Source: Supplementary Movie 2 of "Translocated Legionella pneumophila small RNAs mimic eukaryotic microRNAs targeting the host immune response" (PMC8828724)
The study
The authors purify extracellular vesicles shed by the bacterium L. pneumophila (Lp-EVs), add them to human cells, and test where they go, whether their contents reach the cytosol, and what the bacterial RNAs they carry do to host immune signalling.

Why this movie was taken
It is part of the work locating Lp-EVs inside host cells. A living human U2OS (bone osteosarcoma) cell was labelled with CellLight Rab5 (red, early endosomes) and Rab7 (green, late endosomes), then incubated with purified Lp-EVs from wild-type bacteria grown to post-exponential phase, their membranes stained with DiD dye (white). It is a single-panel, close-up 3D time-lapse from a spinning-disk confocal microscope (63x objective): 21 frames, one per minute, over 20 min. The printed clock appears to run from about 03:59 to 23:59 (min:s); its leading characters are hard to read and its zero point is not stated. The X and Y axis arrows at lower left are each labelled 0.55 µm.

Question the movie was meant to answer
Where is a single internalised Lp-EV relative to Rab5- and Rab7-labelled compartments over time?

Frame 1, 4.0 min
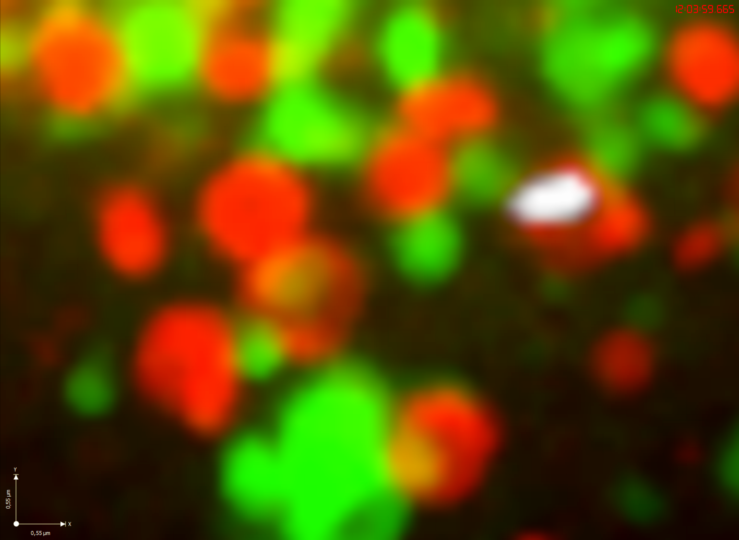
The cell is sorting endocytosed material, and the bacterial vesicle is already pressed against an early endosome. In cells generally, Rab5 on early endosomes recruits tethering and fusion factors for incoming cargo. As they mature, Rab7 replaces Rab5 and directs them toward lysosomes. An Lp-EV taken up this way could be carried along to degradation, or its membrane could fuse with the host's and release bacterial RNA into the cytosol, where RNA sensors could meet it. DiD reports the vesicle's lipid, not its RNA, so this movie tests location rather than delivery.

Most compartments here carry predominantly Rab5 or Rab7, so the two stages are largely distinct. A few Rab5 bodies also contain Rab7 signal, including a pale, ring-like one touching a Rab5 endosome of similar size. These may be maturing, or simply overlapping in depth. Many endosomes approach or exceed 1 µm, perhaps enlarged by Rab overexpression.

The compact DiD signal sits on one flank of a Rab5 compartment, with Rab5 along its upper edge and below it, and a Rab7 structure close by. This fits an Lp-EV in or docked on an early endosome, but one view cannot separate enclosure from contact. About 1 µm long after blur, the signal could also be a small cluster of vesicles.

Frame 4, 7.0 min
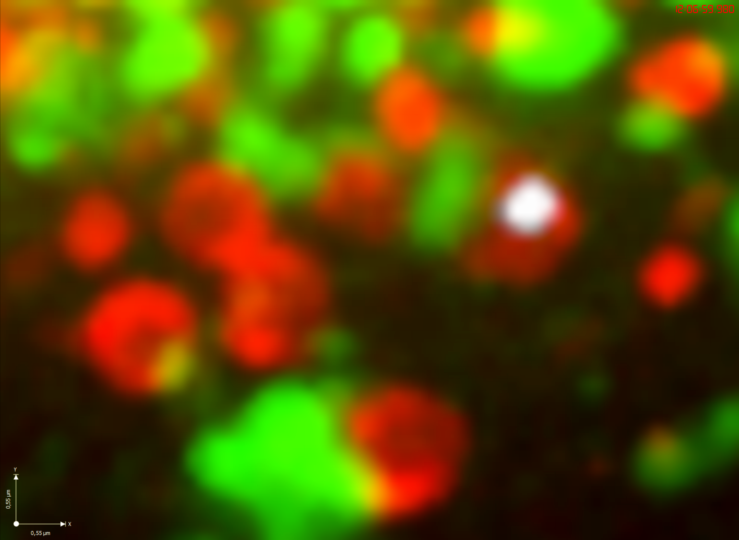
The Lp-EV signal stays with its Rab5 compartment for three minutes while shifting within its outline, which fits cargo held by an early endosome better than a chance pass. By 5 min Rab5 borders it on several sides, and at 7 min Rab5 still surrounds much of it, though enclosure is unproven without depth.

The DiD signal splits into two touching lobes at 6 min, then appears as one round spot about 0.65 µm across. Probably two or more vesicles sit together and rotated into line or left focus; motion during the scan could also double a single particle.

A Rab7 compartment extends toward the Lp-EV at 5 min and has withdrawn by 6 min, leaving no clear Rab7 on the Lp-EV's compartment, so conversion is not evident.

The pale ring-like body noted earlier loses most of its Rab7 signal by 5 min, making depth overlap likelier than maturation. Dimmer centres in several Rab5 bodies fit Rab5 on the membrane around a lumen.

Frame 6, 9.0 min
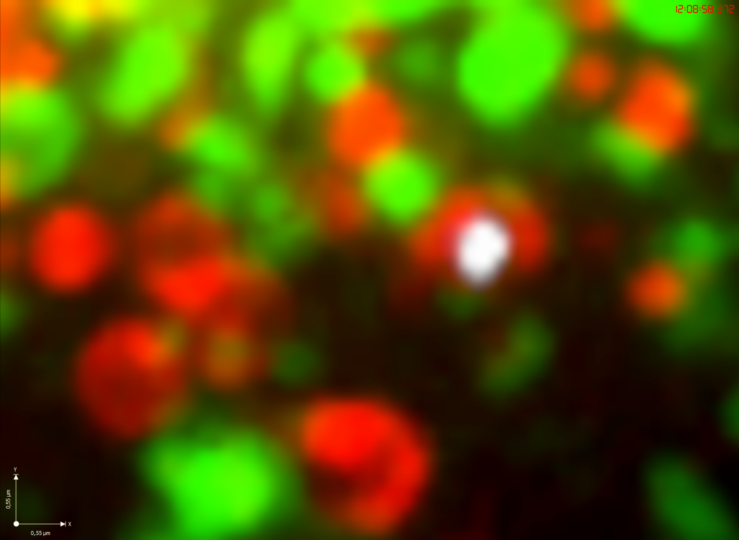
The early endosome keeps its bacterial cargo and shows no clear hand-over to Rab7. The Rab5 compartment shifts by about 0.4 µm over two minutes, and neighbouring endosomes shift by the same amount, so this is mostly drift of the cell or stage rather than directed transport. The Lp-EV shifts further, about 0.7 µm, because it also moves within that compartment from the upper part to the lower edge, leaving Rab5 above and beside it. It may be sliding along the membrane, or the endosome may be rotating or tilting in depth.

The neighbouring Rab7 compartment rounds up and comes to touch the Lp-EV's endosome, while a weak patch of mixed Rab5 and Rab7 signal appears on its upper rim. This could be docking or early Rab7 recruitment, but overlap in depth is equally possible, and most of the rim remains Rab5.

Elsewhere, a large Rab7 body separates from a Rab5 endosome and their overlap disappears, suggesting transient contact or depth overlap rather than conversion. That endosome's hollow outline at 8 min supports Rab5 membrane around a lumen.

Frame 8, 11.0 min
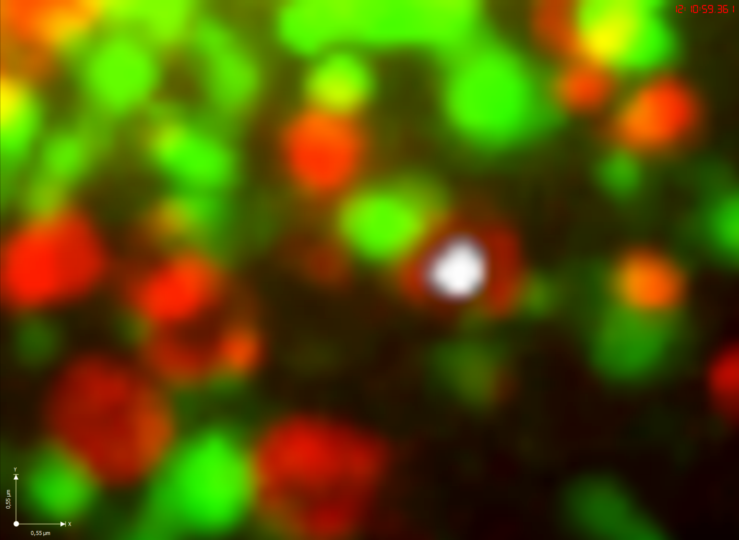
The Lp-EV now looks more like cargo in an early endosome's lumen. It lies at the compartment's lower edge at 9 min and its upper edge at 10 min, then near the middle at 11 min, with Rab5 arcs on both sides and a fainter one above. Switching sides while staying with the compartment suggests cargo moving inside it, though rotation of an endosome with an attached vesicle could look similar.

The Rab5 rim is dimmer at 11 min. In HeLa cells, Rab5 drops only once Rab7 has reached about half its maximum on the same rim (PMC8635980). No Rab7 rim has appeared here, and a large Rab5 endosome nearby also dims, so a focus change is likelier than conversion.

The Rab7 compartment remains against the Lp-EV's endosome but has parted from the Rab5 body on its other side. The mixed patch I considered possible Rab7 recruitment now sits beside this Rab7 compartment, so it is probably a separate structure. Contact continues, without visible fusion or DiD transfer.

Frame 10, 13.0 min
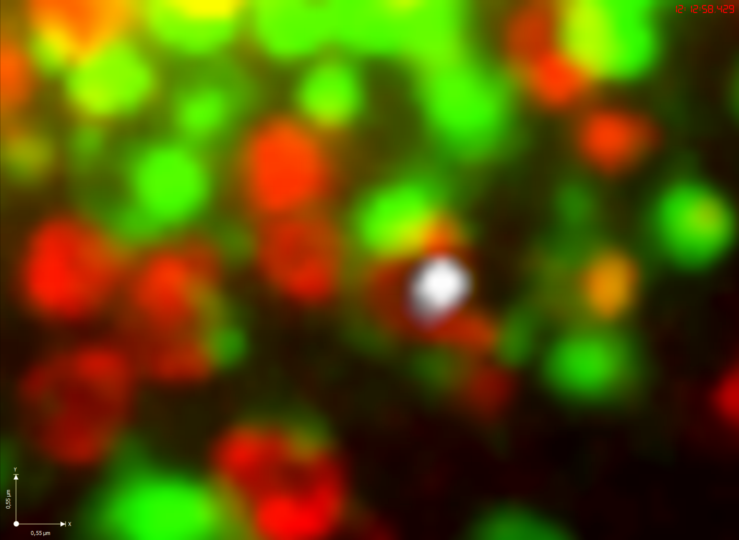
The early endosome still holds its bacterial cargo, and its Rab5 recovers rather than giving way to Rab7. At 12 min the Lp-EV lies on the side facing the Rab7 compartment, with only faint Rab5 on its far side. By 13 min it sits at the opposite edge, with stronger Rab5 beside and below it. This rebound makes the earlier dimming more likely a focus change than Rab5 loss. The repeated side-switching fits mobile cargo or a turning endosome, but with one edge lacking clear Rab5, full enclosure remains unproven.

The DiD signal elongates to about 0.8 µm at 12 min and keeps a dim tail at 13 min, again suggesting a small cluster, or motion during the scan.

A bright Rab5 patch appears between the Lp-EV and the Rab7 compartment, overlapping Rab7. It could be a Rab5 domain at a contact site or a separate small endosome; one frame cannot show conversion. Nearby, a large Rab5 endosome reveals a patchy rim, consistent with Rab5 concentrating in membrane domains.

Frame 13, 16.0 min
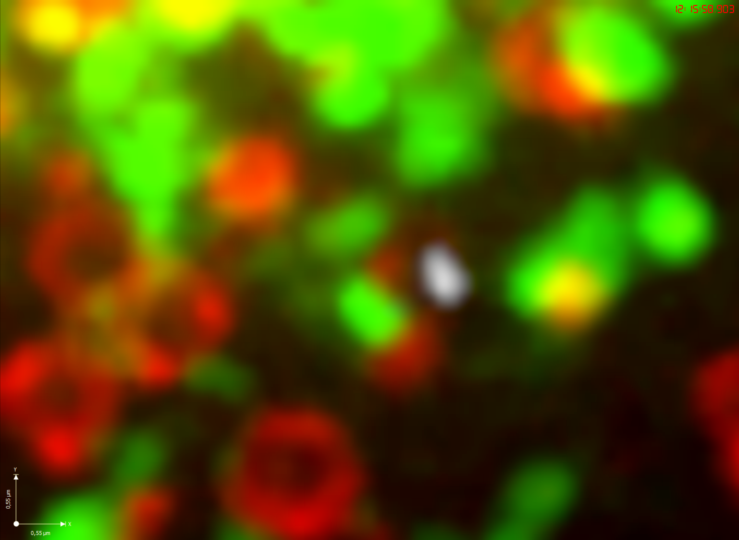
The early endosome carrying the bacterial cargo now shows less Rab5, while a Rab7 compartment presses closely against it. At 14 min Rab5 still lies beside and below the Lp-EV, but by 15 min only faint arcs remain, and at 16 min patches persist mainly on the Rab7-facing side. The Rab5 recovery I noted at 13 min therefore did not last. This could be early Rab5 loss, since other Rab5 endosomes stay bright, but the DiD also dims at 16 min, so the compartment may simply be leaving focus.

The Lp-EV touches the Rab7 compartment at 15 min, then lies apart from it at 16 min, as a bright Rab7 body sits between two Rab5 patches. Close apposition could precede fusion or conversion, but no Rab7 rim surrounds the Lp-EV and neither membrane gains visible DiD.

The DiD changes from two unequal lobes to a round spot and then an oval, again fitting a small, turning cluster.

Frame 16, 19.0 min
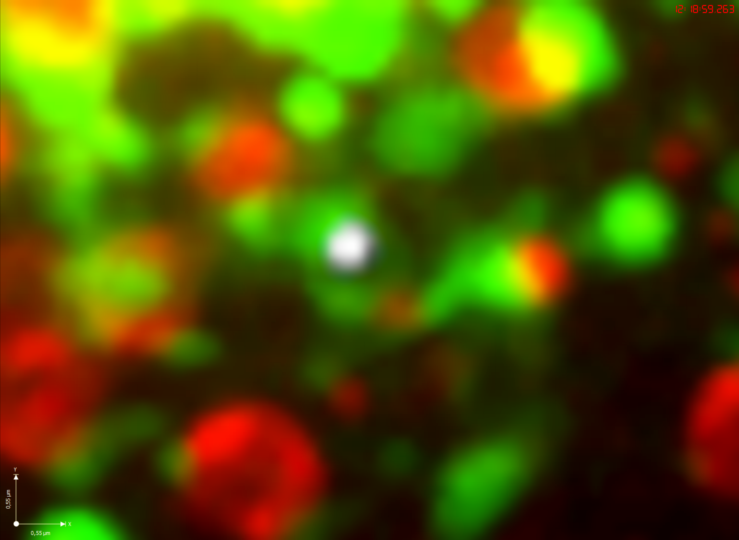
The bacterial cargo is passing from a Rab5 to a Rab7 association, the clearest change so far. Between 16 and 17 min the Lp-EV moves about 0.7 µm toward the adjacent Rab7 body, while most neighbours shift less, and comes to rest against a bright Rab7 crescent. Rab5 no longer borders it; weak patches stay behind to one side and scatter. Because DiD brightens again and nearby Rab5 endosomes stay strong, the focus loss I favoured at 16 min is now less likely to explain the Rab5 decline.

By 18 min Rab7 lies on opposite sides of the Lp-EV, and at 19 min the crescent has dimmed to a weak, uneven Rab7 halo with one mixed patch nearby. Joining an existing Rab7 body fits this better than gradual Rab exchange on the original rim. Fusion of Rab5 with Rab7 compartments drives this transition in Dictyostelium macropinosomes (PMC8980073). Exchange remains possible, since it takes about 4 min in HeLa cells (PMC8635980).

Stacking in depth also remains possible: a hollow Rab5 endosome nearby gains strong Rab7 signal inside its outline at 19 min while keeping its Rab5 ring. DiD stays compact, so nothing here indicates the Lp-EV's membrane merging with the host's.

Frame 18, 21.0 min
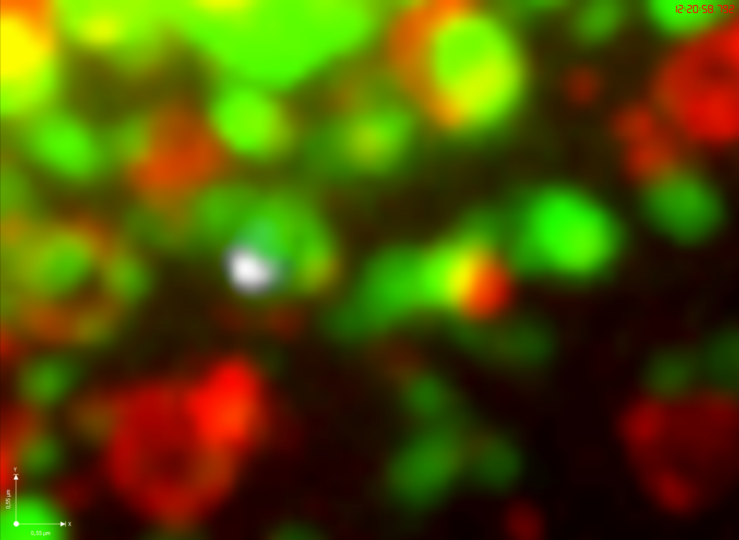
The bacterial cargo remains with Rab7 and does not return to Rab5, which supports passage to a late-endosome-like compartment. Rab7 is faint and mostly on one side at 20 min. By 21 min the Lp-EV sits on the edge of a rounded Rab7 compartment about 1 µm wide, with a small mixed Rab5/Rab7 patch on its far rim. That patch could be residual Rab5 on a maturing membrane or a neighbour in contact. Because Rab7 does not encircle the Lp-EV, docking remains possible, and fusion cannot be distinguished from Rab exchange.

The DiD forms two lobes at 20 min, then a bright spot with a faint, apparently DiD-containing patch inside the Rab7 outline. This weakens my statement that DiD stays compact, but a second vesicle leaving focus is likelier than lipid spreading, and neither shows RNA release.

Nearby, a small Rab5 body reaches the large Rab5 endosome and remains as a distinct bulge, consistent with early-endosome docking, which Rab5 is known to promote. The other hollow Rab5 endosome still overlaps Rab7, with a dimmer but complete Rab5 ring at 21 min. It may be in contact with Rab7 bodies, stacked with them, or beginning to mature.

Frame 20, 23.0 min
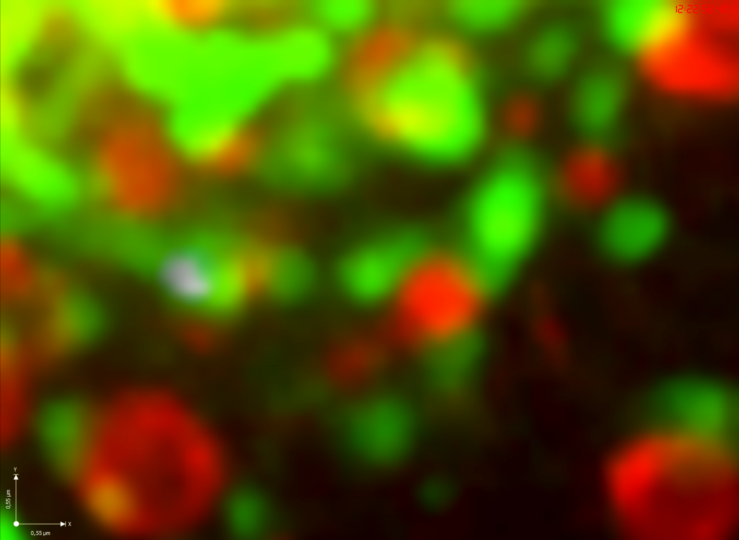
The bacterial cargo stays with Rab7 and gains no Rab5 rim, so passage to a late-endosome-like compartment remains the best reading. At 22 min Rab7 lies above and beside the Lp-EV, with only faint signal below. By 23 min the Lp-EV sits at the end of a small Rab7 body, and the mixed Rab5/Rab7 patch lies beyond that body, so it is probably a neighbour rather than residual Rab5 on the cargo's membrane. Full enclosure is still unproven.

The faint DiD patch seen at 21 min becomes a distinct second lobe at 22 min, supporting a second vesicle over lipid spreading. DiD dimming at 23 min could be focus loss or bleaching, and does not show RNA release.

The small docked Rab5 body flattens into the large Rab5 endosome and is no longer distinct by 23 min. Early-endosome fusion would do this, but so would the body turning out of focus. Nearby, a Rab7 compartment extends two arms at 22 min and loses the upper one, probably through brief microtubule-driven tubulation.

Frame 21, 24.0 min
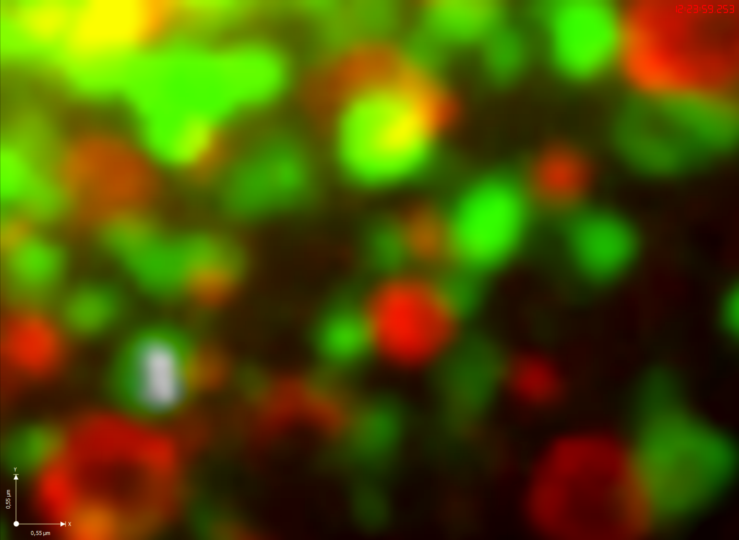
The cell now appears to hold the bacterial cargo within a Rab7 compartment, the strongest evidence yet for its passage from early to late endosome. Rab7 forms a halo about 0.8 µm wide around much of the Lp-EV, broader on one flank and thin on the other, with no Rab5 rim. A small Rab5-rich spot only touches the thin flank. This favours a lumenal position over the docking I had kept open, though depth overlap is not excluded.

The Lp-EV moves about 0.9 µm beyond its neighbours' shared drift, toward the large Rab5 endosome, probably by a short microtubule-driven run. The mixed Rab5/Rab7 patch stays behind beside another Rab7 body, supporting my reading of it as a neighbour. The Lp-EV may have kept its own Rab7 membrane or met another; one-minute sampling cannot tell.

DiD recovers to about its 22 min level and is elongated, about 0.7 µm long, so the 23 min dip was probably focus loss. It is still well below its brightness early in the movie, so slower bleaching or a partial loss of focus may also contribute. It remains a compact deposit, with no visible lipid spreading; RNA release remains untested.

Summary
The cell carries the internalised bacterial vesicle through its endosomal pathway, in which, from other work, Rab5 marks early endosomes and Rab7 marks later ones heading for lysosomes. From 4 to about 14 min the Lp-EV stays with a Rab5 compartment. Its switches of side within the Rab5 outline (9–13 min) fit mobile cargo in a lumen or a turning endosome. A Rab7 body stays close for much of this period. Rab5 fades at 15–16 min, and at 17 min the Lp-EV moves against a Rab7 crescent, leaving weak Rab5 patches behind. Rab7 then remains its main partner, though often weak and one-sided, until a partial halo surrounds the Lp-EV at 24 min. The compartment could have fused with a Rab7 body, exchanged Rab5 for Rab7, or both. No Rab7 rim appeared as Rab5 faded, and in HeLa cells Rab5 falls only when Rab7 is half-way up (PMC8635980), so joining an existing Rab7 body is somewhat likelier; one-minute sampling cannot decide. DiD remains mostly compact and often bilobed, probably a small vesicle cluster, without visible lipid spreading, though it dims over the movie. Most neighbouring Rab5 endosomes keep their Rab5, so the change was local rather than a general loss of Rab5 signal.

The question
The movie answers this partly. The Lp-EV is first at or inside a Rab5 compartment (4–14 min; the 9 min frame shows Rab5 above and beside it), then between identities (15–16 min, with scattered Rab5 patches and a nearby Rab7 body), then associated with Rab7 without a Rab5 rim (17–24 min; 21 and 24 min are clearest). The order, Rab5 then Rab7, is well supported. Enclosure is not proven: at 21 min the Lp-EV sits on a Rab7 edge, and only at 24 min does Rab7 border much of it. This is one DiD signal, possibly several vesicles, with unknown time since uptake. The movie does not test RNA release.

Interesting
1. Rab5 and Rab7 overlap in two other places without a completed switch. A Rab7 body is cradled by Rab5 signal at 16, 21 and 24 min, and a hollow Rab5 endosome gains Rab7 inside its outline at 19–21 min while keeping its Rab5 ring. These could be lasting contacts, stacking in depth, or slowly maturing hybrids. I am moderately sure that each is the same structure over time, less sure that the membranes touch. Super-resolution or correlative electron microscopy would tell.

2. A large Rab5 endosome stays hollow and patchy, without a Rab7 rim, and may absorb a small Rab5 body at 20–23 min. Fusion may outpace maturation, perhaps because of Rab5 overexpression. My confidence in the fusion is low to moderate, because the small body could have turned out of focus; endogenously tagged Rab5 and a lumenal dextran-mixing assay would test this.

3. The Lp-EV shifts beyond most neighbours' motion around Rab5 loss (16–17 min) and again at 23–24 min, by about 0.7 and 0.9 µm beyond the shared drift. Motor-driven transport may accompany maturation. My confidence is low with one-minute sampling; second-scale volumetric tracking with nocodazole or dynein inhibition, compared with dye-only or inert-particle controls, would test it.

